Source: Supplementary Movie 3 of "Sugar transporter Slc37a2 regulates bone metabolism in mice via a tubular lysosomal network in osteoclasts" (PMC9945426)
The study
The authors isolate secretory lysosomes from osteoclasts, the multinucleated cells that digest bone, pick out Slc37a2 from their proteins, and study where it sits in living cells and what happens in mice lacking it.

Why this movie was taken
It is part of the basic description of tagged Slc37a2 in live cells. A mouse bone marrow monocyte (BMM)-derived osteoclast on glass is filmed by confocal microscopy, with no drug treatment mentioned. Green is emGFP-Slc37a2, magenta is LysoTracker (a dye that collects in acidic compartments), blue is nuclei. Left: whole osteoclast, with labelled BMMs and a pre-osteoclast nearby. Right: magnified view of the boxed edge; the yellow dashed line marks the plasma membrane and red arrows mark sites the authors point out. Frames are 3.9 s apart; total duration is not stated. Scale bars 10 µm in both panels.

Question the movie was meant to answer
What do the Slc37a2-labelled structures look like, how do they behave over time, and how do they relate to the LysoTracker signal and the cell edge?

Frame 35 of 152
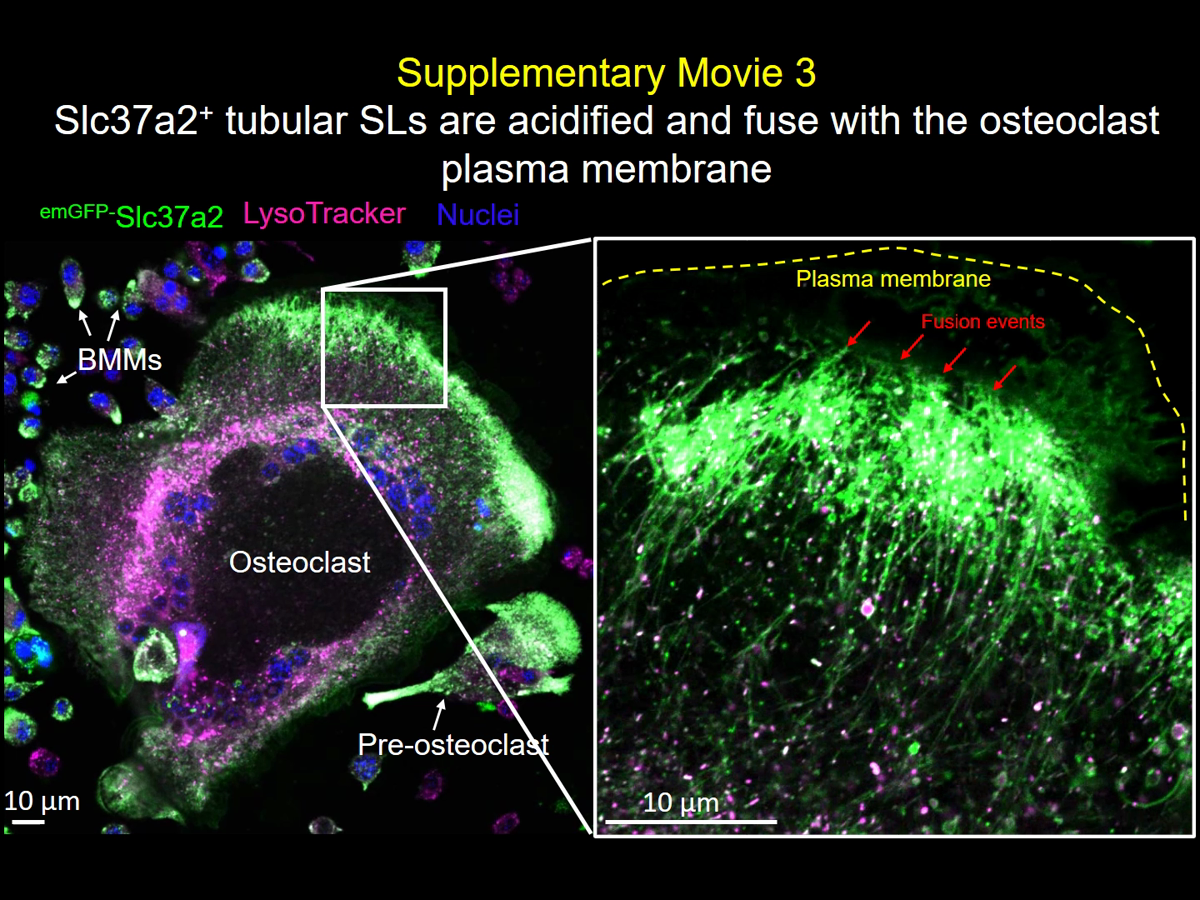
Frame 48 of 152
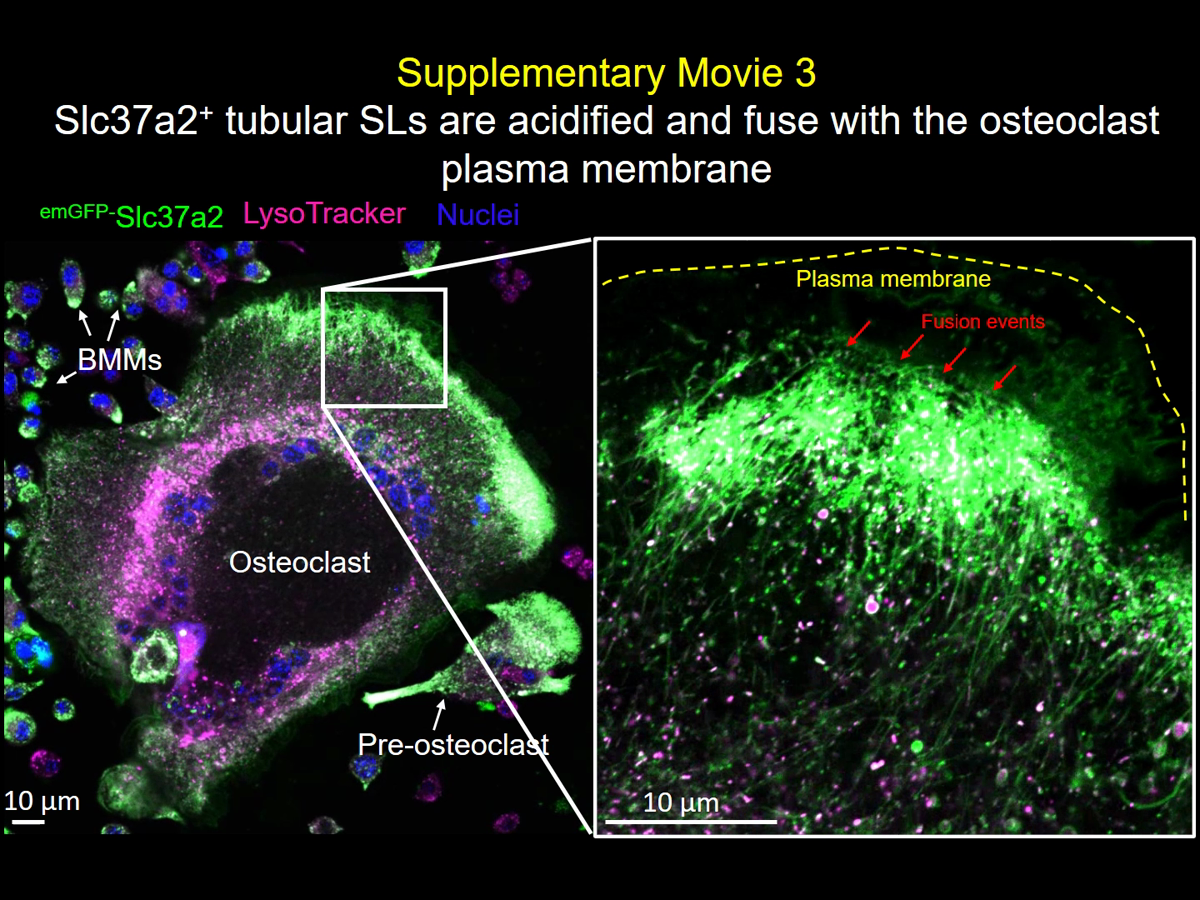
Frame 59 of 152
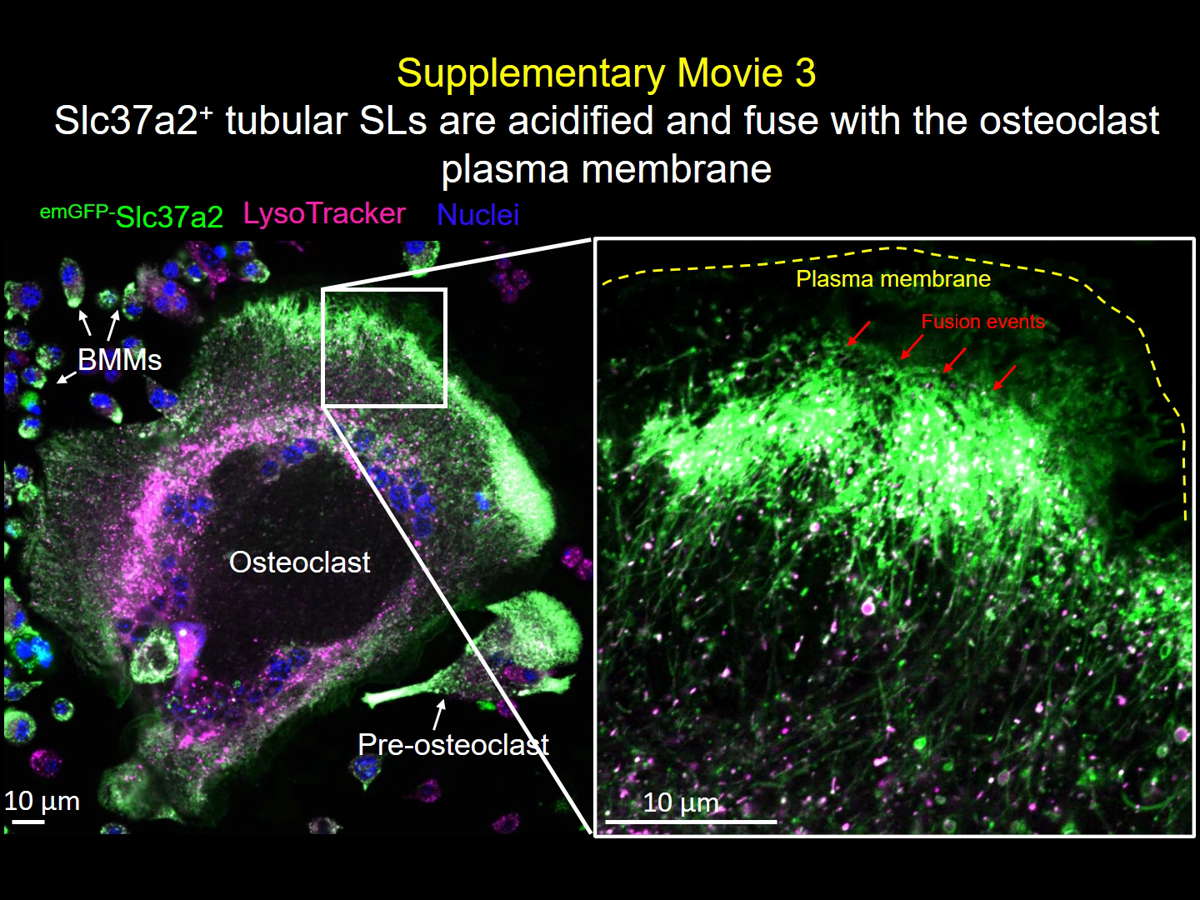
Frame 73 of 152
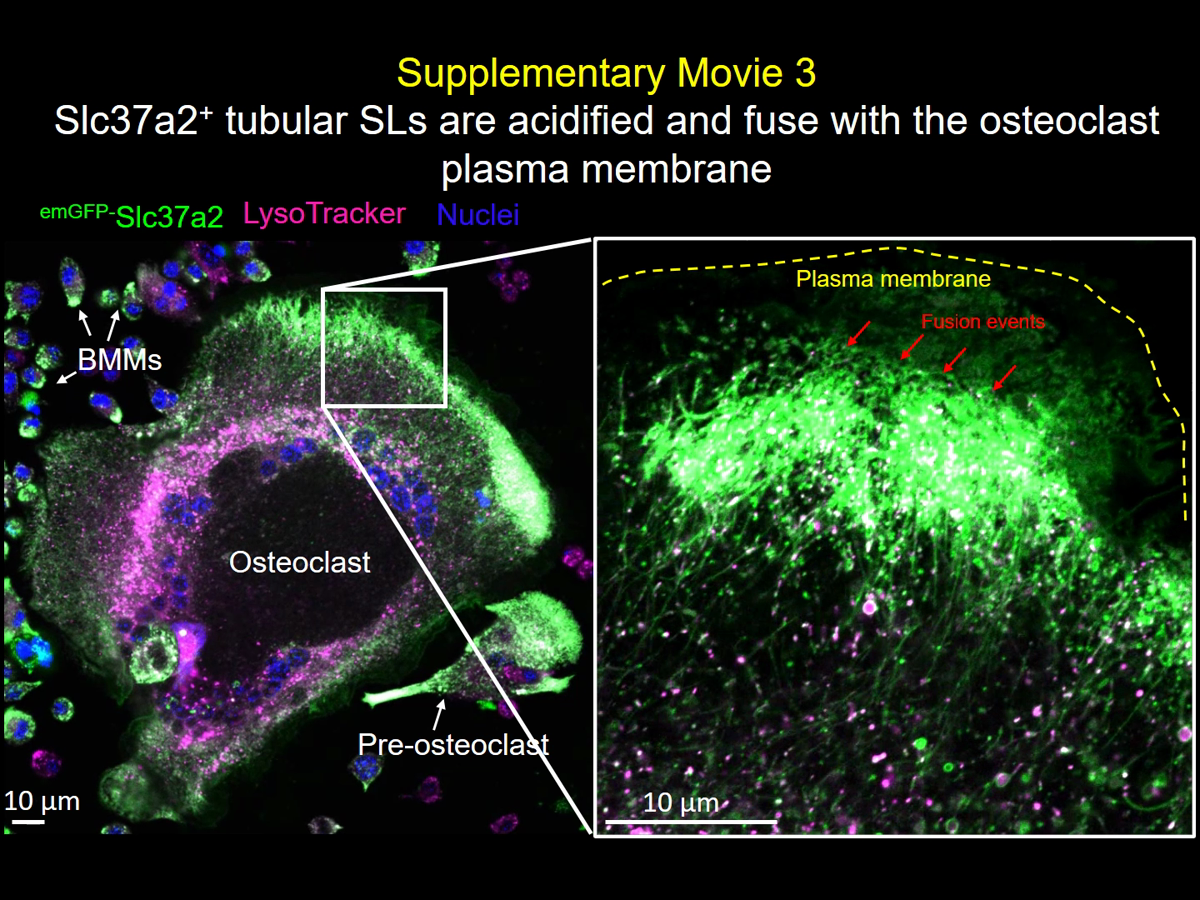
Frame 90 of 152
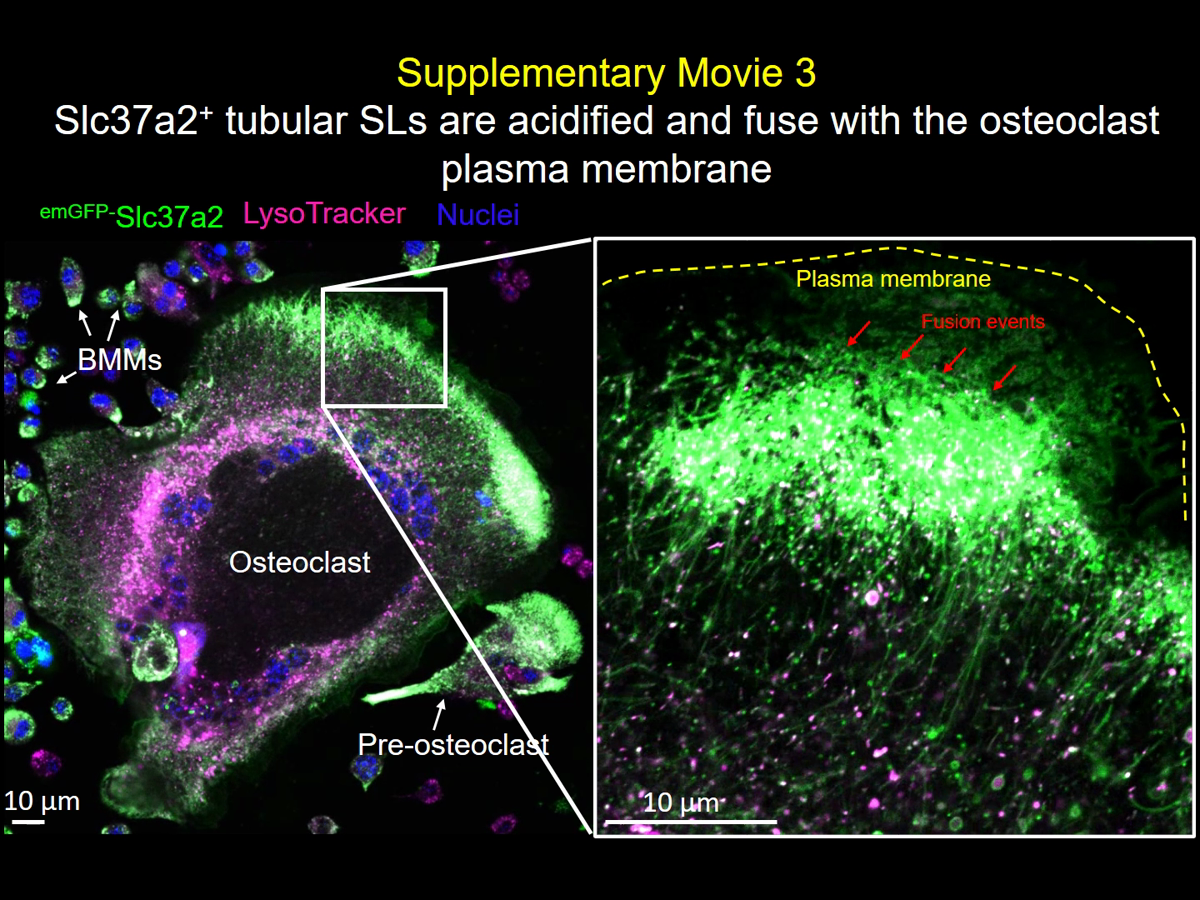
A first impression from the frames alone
An array of long radial tubules collapses into one crowded peripheral band within about 3 minutes. Seen: the cell starts with two masses and separately resolved long radial Slc37a2 tubules. By about frame 109 it has one filled band, and fewer long strands remain deep in the cytoplasm. Inference: the network may undergo net translocation and compaction, with outward transport exceeding return, rather than steady-state turnover. No stimulus was given, so illumination or loading with a weakly basic dye might drive it. A slow focus change is the main rival, and the bright parts are saturated.

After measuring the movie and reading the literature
Two lysosome clusters merge at an osteoclast edge
In one bone-digesting cell filmed for about three minutes, two clusters of acidic lysosome tubules at the edge filled in to one dense band, but the added signal is not matched by a loss from the cytoplasm visible behind it, and a single optical plane cannot tell real movement from a thickening or refocused cell edge.

What cannot be tested comes first: this movie is one optical plane of one cell, with no z-stack, focus series, light-dose series or dye-free repeat. No cause can be settled.

Osteoclasts keep bone-digesting enzymes in secretory lysosomes, here tubules packed near the cell edge. The first reader saw two tubule masses turn into one band and proposed net outward collapse of the network.

The merging is in the pixels of 1 magnified view of 1 cell. After removing repeated frames the inset holds 54 time points, about 207 s, and the jump at frame 150 is a loop. The gap between the masses nearly doubles in Slc37a2 signal and almost triples in LysoTracker; the dense area grows from 131 to 208 um2. Green is heavily saturated, but LysoTracker is under 1% saturated in the band and shows the same fill. Loss of long inner strands is weak.

The collapse explanation fails a budget test. LysoTracker in the band rises 59% while the cytoplasm behind also rises 9%; green behind falls 3% while the band gains 33%. The visible inner region is not the main source. Against my reading, puncta behind the band do step outward on average, faster than slow local drift just behind it, and the band itself shifts inward by about 0.7 um. A minor radial contribution, or transit from cytoplasm outside the view, remains possible.

Two other things are seen. Along the edge, streaks from both flanks bend to the centre, judged by eye. The lamella in front changes from a dark void outlined by membrane to a hazy sheet and partly reopens, its signal peaking at 2.8-fold and falling back. The plane therefore meets a different part of the lamella in the same minutes. Sharpness behind the band is unchanged, and the band stays filled when the lamella signal falls, so one simple focus slip is not enough. I infer an edge that gathers and thickens or settles into the plane; tilted tubules in a shifting plane could mimic gathering.

Merging recurs in 0 of 4 other movies opened. One other cell, without LysoTracker, gains rim signal modestly without merging, and the wide scan of the same cell shows little.

The paper passages and figures I opened do not mention merging; Fig. 4 shows that optical level alone changes Slc37a2 density. Peripheral accumulation over days of differentiation is known (PMC5928161). Only the minutes scale is left as new, on one cell, so I score it low.

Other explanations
1. Net radial translocation or compaction (first reader). For: outward puncta bias, 52-58% of larger steps outward and stronger in the second half; outward bias above slow drift just behind the band; band drifting inward while structures behind drift outward, a small radial convergence; weak strand loss. Against: inner red rises; green behind loses 1.6 units against a band gain of 38. Material in transit from cytoplasm outside the inset is not excluded. About 15% as main cause; a minor contribution is plausible.

2. Pure focus drift or stage settling. For: lamella void filling, both channels rising, no axial control. Against: unchanged detail behind the band, different lamella and band time courses. About 20% as sole cause (included in the 65% above).

3. Light- or LysoTracker-driven response. For: the zoomed scan changes more than the wide scan. Against: Movie 1A has some rim build-up without LysoTracker. Scan order and dose unknown; untestable here. About 10%.

4. Display saturation or LysoTracker brightening. Saturation adds to the filled look in green, but nearly unsaturated red shows the same fill. Under 10%.

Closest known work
Nearest opened: PMC5928161. Mouse osteoclasts not on bone, thin (about 2 um); CD68 lysosomes reach the periphery by day 4 of differentiation together with peripheral microtubules, requiring V-ATPase a3/Rab7. Same: peripheral lysosome accumulation. Different: fixed cells, days. Left as new: only a minutes-scale merging of two masses, in 1 cell and one plane.
PMC9945426 (source, opened): same cell and marker, dynamic tubules contacting the edge; consolidation of the band not reported.
PMC10135754 (opened): LRRK1 needed for lysosomes to reach the ruffled border and periphery on bone; no such time course in the passages read.
PMC11094054 (opening only): RUFY4 in osteoclast endo-lysosomal trafficking.
PMC3240744 (opening only): Arl8/SKIP/kinesin-1 distribute lysosomes outward; mechanism only.
Six searches, not exhaustive; none surfaced minutes-scale lateral merging in osteoclasts.

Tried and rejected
Registration of the inset to the left-panel box to order the two scans: correlations 0.56-0.67, scale ambiguous. First drift script failed on an unsupported argument, rerun. Fixed-mask zones in Movie 1A overstated the rim rise (29->45) because the edge moves; replaced by a moving edge. Long-strand counting too noisy to carry a claim. Frame-150 'return' rejected as a loop. Summed difference map (gain 6.8, loss 2.7) not used as a budget because green saturates; its loss at the band flanks is consistent with lateral gathering. My first draft said bulk drift explains most of the puncta bias; the numbers do not support that just behind the band, and it is withdrawn.

